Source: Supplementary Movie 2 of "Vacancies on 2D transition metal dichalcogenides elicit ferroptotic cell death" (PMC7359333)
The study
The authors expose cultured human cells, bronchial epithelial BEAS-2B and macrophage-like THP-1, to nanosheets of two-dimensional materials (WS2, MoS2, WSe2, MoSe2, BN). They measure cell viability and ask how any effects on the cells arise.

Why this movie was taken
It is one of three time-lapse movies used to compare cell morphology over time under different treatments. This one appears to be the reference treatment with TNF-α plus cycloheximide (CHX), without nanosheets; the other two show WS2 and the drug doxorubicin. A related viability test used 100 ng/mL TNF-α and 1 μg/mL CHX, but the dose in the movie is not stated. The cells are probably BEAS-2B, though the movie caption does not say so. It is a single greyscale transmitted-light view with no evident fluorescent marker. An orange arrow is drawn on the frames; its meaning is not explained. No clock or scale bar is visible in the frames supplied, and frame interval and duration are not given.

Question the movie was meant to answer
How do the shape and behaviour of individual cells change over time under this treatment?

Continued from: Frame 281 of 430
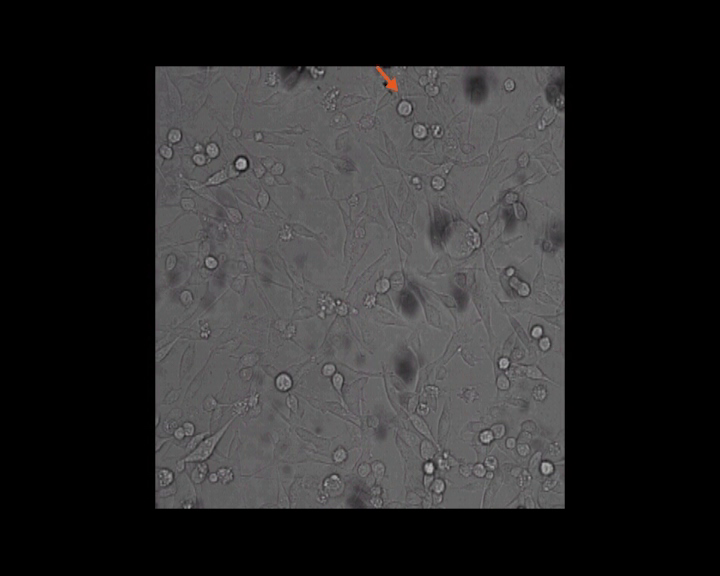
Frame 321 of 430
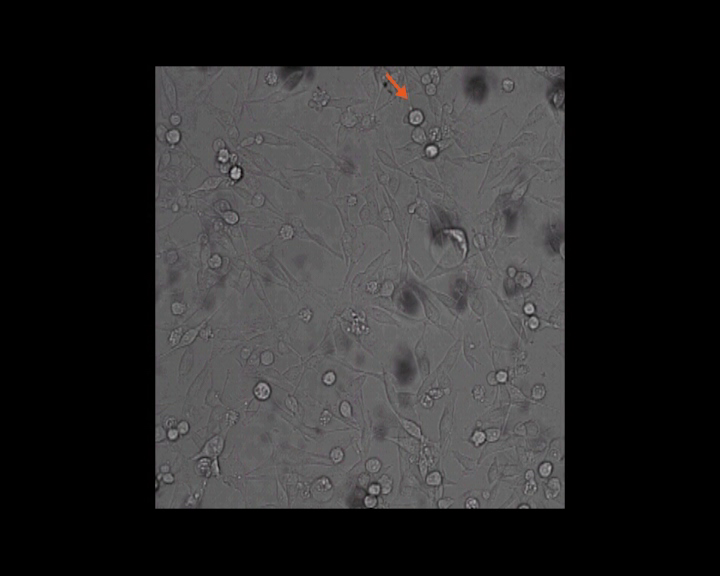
Execution still begins cell by cell, but how long blebs last varies widely. In the left-hand group of round cells, one sphere becomes a rosette within a few frames and then tightens into a lobed body. The round cell behind the arrow, smooth until now, gains a scalloped edge with thin spikes against its blebbing neighbour, probably early blebs plus retraction fibres. A rosette among spread cells toward the lower right, by contrast, barely changes throughout; its cortex may be losing the ATP or myosin activity needed to pull lobes back.

The arrowed cell stays smooth and spherical, with neither blebs nor a furrow, so prolonged mitotic arrest and detachment before execution both remain possible. The round dying cell beside it gradually pales, which fits failing ion control, though focus could contribute.

The ballooned cell regains a bright, angular crescent and keeps it, so my rolling explanation looks less secure; shifting contents or a turning clump would fit too.

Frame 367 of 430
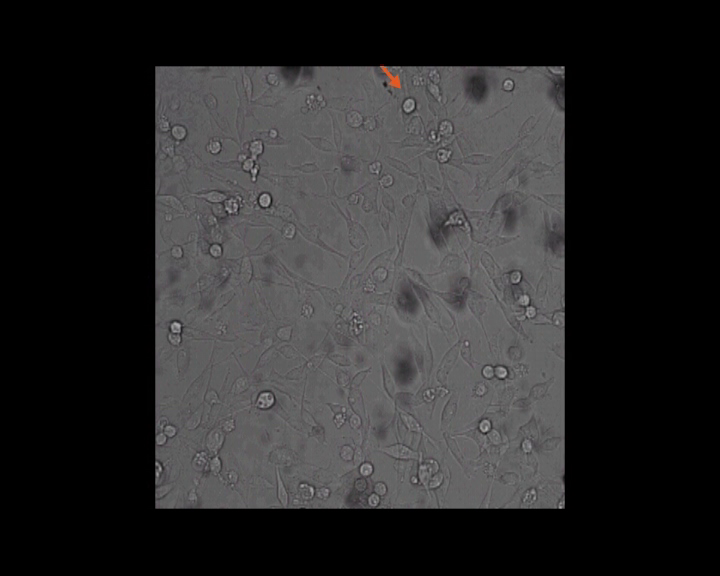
Dying cells are condensing at different rates, while some attached cells are only now rounding up. Left of centre, a pale cell beside a tailed neighbour becomes rounder, breaks into a rosette and then tightens, while the tailed cell stays smooth. Above them, another rosette appears and smooths again quickly. The cell behind the arrow also loses its scalloped edge, so those blebs were probably retracted.

Toward the lower right, a spindle cell lying against a round one pulls in its tail and becomes a sphere, so two equal spheres touch late in the interval. Both cells were there beforehand, so this is not a division; detachment or mitotic rounding of the spindle remain possible.

The envelope of the ballooned cell is clear for the first half, then fades over several frames and leaves the bright granular cap most prominent. A faint rounded edge can still be made out late, so rupture is not shown; partial deflation, dilution of its contents or a focus change would fit.

The arrowed cell becomes slightly oval and its width falls by about 8%, while another large smooth sphere to its lower left shows no such steady shrinkage. Slow water loss is likely, but it neither blebs nor cleaves, leaving its fate open.

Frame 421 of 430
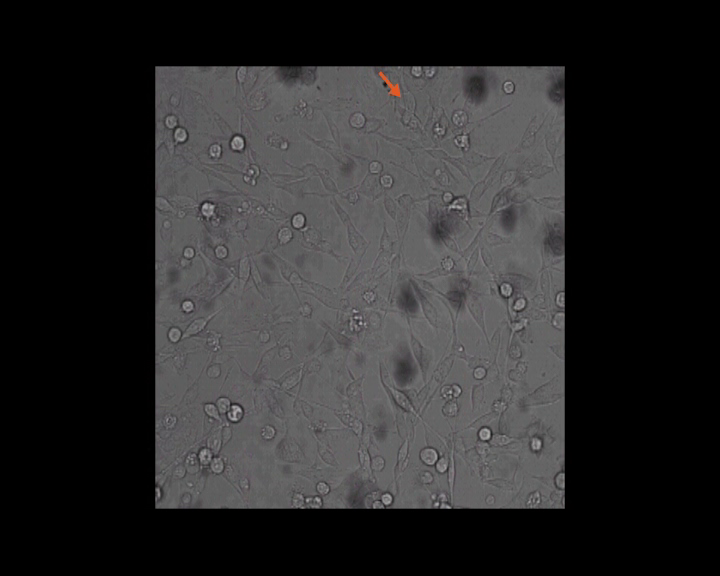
Some rounded cells are leaving that state while neighbours finish dying. The arrowed cell stays smooth but keeps shrinking, then collapses within about ten frames: a dark line crosses it, its bright body narrows to a small refractile cap, and a lumpy, textured patch replaces it against a flat cell. Thin outlines reaching the arrow tip were already there before the sphere went, so they are weak evidence that it re-spread, although the nearest one widens as it disappears. Re-spreading, a late division or breakdown of a shrunken dying cell are all possible; the slow shrinkage favours death, the lack of a rosette does not.

The paired spheres toward the lower right pale within a few frames and then part ways. The former spindle flattens back into an angular, spread cell, so its rounding was reversible, while the other regains its sharp rim and stays smooth. Lower still, a spindle cell abruptly becomes a large smooth sphere, its fate open.

Left of centre, the rosette condenses into a bright, spiky body, while small spheres spread out beside it, probably apoptotic bodies. The pale cell farther right blebs, then grows smoother; the bright sphere drifting against it never blebs. The ballooned cell shows a rounded outline again beside its granular cap, so its envelope had dimmed rather than been lost.

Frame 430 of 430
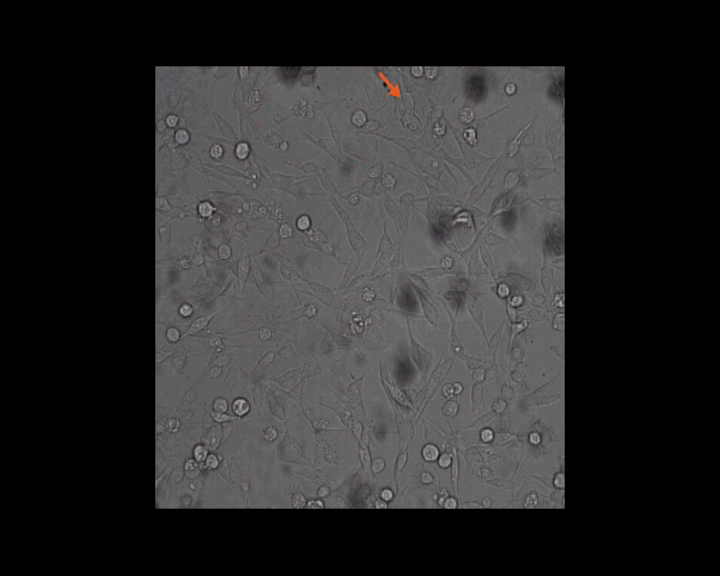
Apoptosis is still asynchronous as the movie ends. Of the two refractile spheres near the middle, below and left of the arrow, both lose their sharp rims within a few frames; the lower becomes scalloped with blebs, while the upper stays pale without a rosette. The lower is probably starting execution, but the upper could be flattening or losing ion control.

Farther left, a smooth sphere pales early as a faint lobed patch appears beside it, either its own blebs or an underlying cell in execution. The small spheres beside the spiky condensed body become a broader patch of lobes late on, so a second dying cell may contribute to what I called apoptotic bodies. Above them, an older rosette shrinks to small bright fragments, consistent with final packaging.

Thin, flat cells and a lumpy patch persist at the arrow tip and no sphere returns, so whether the arrowed cell re-spread, divided or broke down stays unresolved. The ballooned cell still has a rounded outline beside its granular cap. Many neighbours remain anchored spindles, so under this treatment death is visibly partial, and rounding alone never settled a cell's fate.

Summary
These adherent human cells, probably BEAS-2B, hold their shape through integrin adhesions and actomyosin tension. In other work, TNF-α with translation blocked lets cFLIP run down, so caspase-8 starts apoptosis, and cleaved ROCK1 drives forceful contraction and blebbing (PMC8087448). Here a few lobed cells are present at frame 1, and new bleb rosettes keep appearing one cell at a time to the end. Each breaks out abruptly, then compacts (frames 23–49), scatters (frame 83), or smooths and blebs again (frames 166 and 250). Other round cells re-spread (frames 23–35, 150–166, 226–233), and one very probably divides (about frame 262). The arrowed cell shortens and lengthens reversibly until about frame 205, is down to one short point by frame 233, is a sphere by frame 250, slowly shrinks, and collapses into a lumpy patch among thin cells at about frames 403–412. A ballooned cell's envelope fades near frame 350, but a rounded outline is still there at frame 430. Many cells are still anchored spindles at the end, so death is visibly partial.

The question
Partly answered. Individual cells under this treatment lose their spread shape, bleb abruptly and then condense or fragment, as apoptosis would (frames 23–54 above the arrow; frame 104 left of it; frames 209 and 236). The timing is staggered, and prolonged rounding is neither required for blebbing nor proof of death: cells also round and re-spread (frames 166 and 233) or divide (frame 262). The arrowed cell never forms a clear rosette, and its end is unresolved. The movie cannot show that TNF-α/CHX caused the deaths, because it has no untreated control, caspase or permeability marker, clock or stated start time, and cells overlap and drift.

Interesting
One cell very probably completes mitosis despite cycloheximide: dark bars cross it at frames 250–258 and a furrow cuts it at about frame 262. It may have been committed before treatment, or translation may be only partly blocked. Confidence is good for the division, low for the reason; a histone reporter with puromycin labelling of new protein would test this.

The arrowed cell stays round and smooth from about frame 250 to 400 while its width falls by about a fifth; another large sphere shows no lasting shrinkage. Slow apoptotic water loss without blebbing would fit. A long mitotic arrest is less likely if translation is blocked, because cycloheximide shortened drug-induced mitotic arrest in other cells by limiting cyclin B1 (PMC2946930). Confidence in the shrinkage is moderate and in the fate low; a histone and caspase-3 dual reporter, with CHX alone as control, would separate these.

The ballooned cell keeps a rounded outline from frame 83 to the end, shifts its granules from one side to the other within two frames near frame 262, and loses contrast near frame 350. A giant vacuole in a live cell, or slow secondary necrosis, could do this. I am confident of the persistence but not the cause; propidium iodide with a membrane or lysosomal dye would distinguish them.

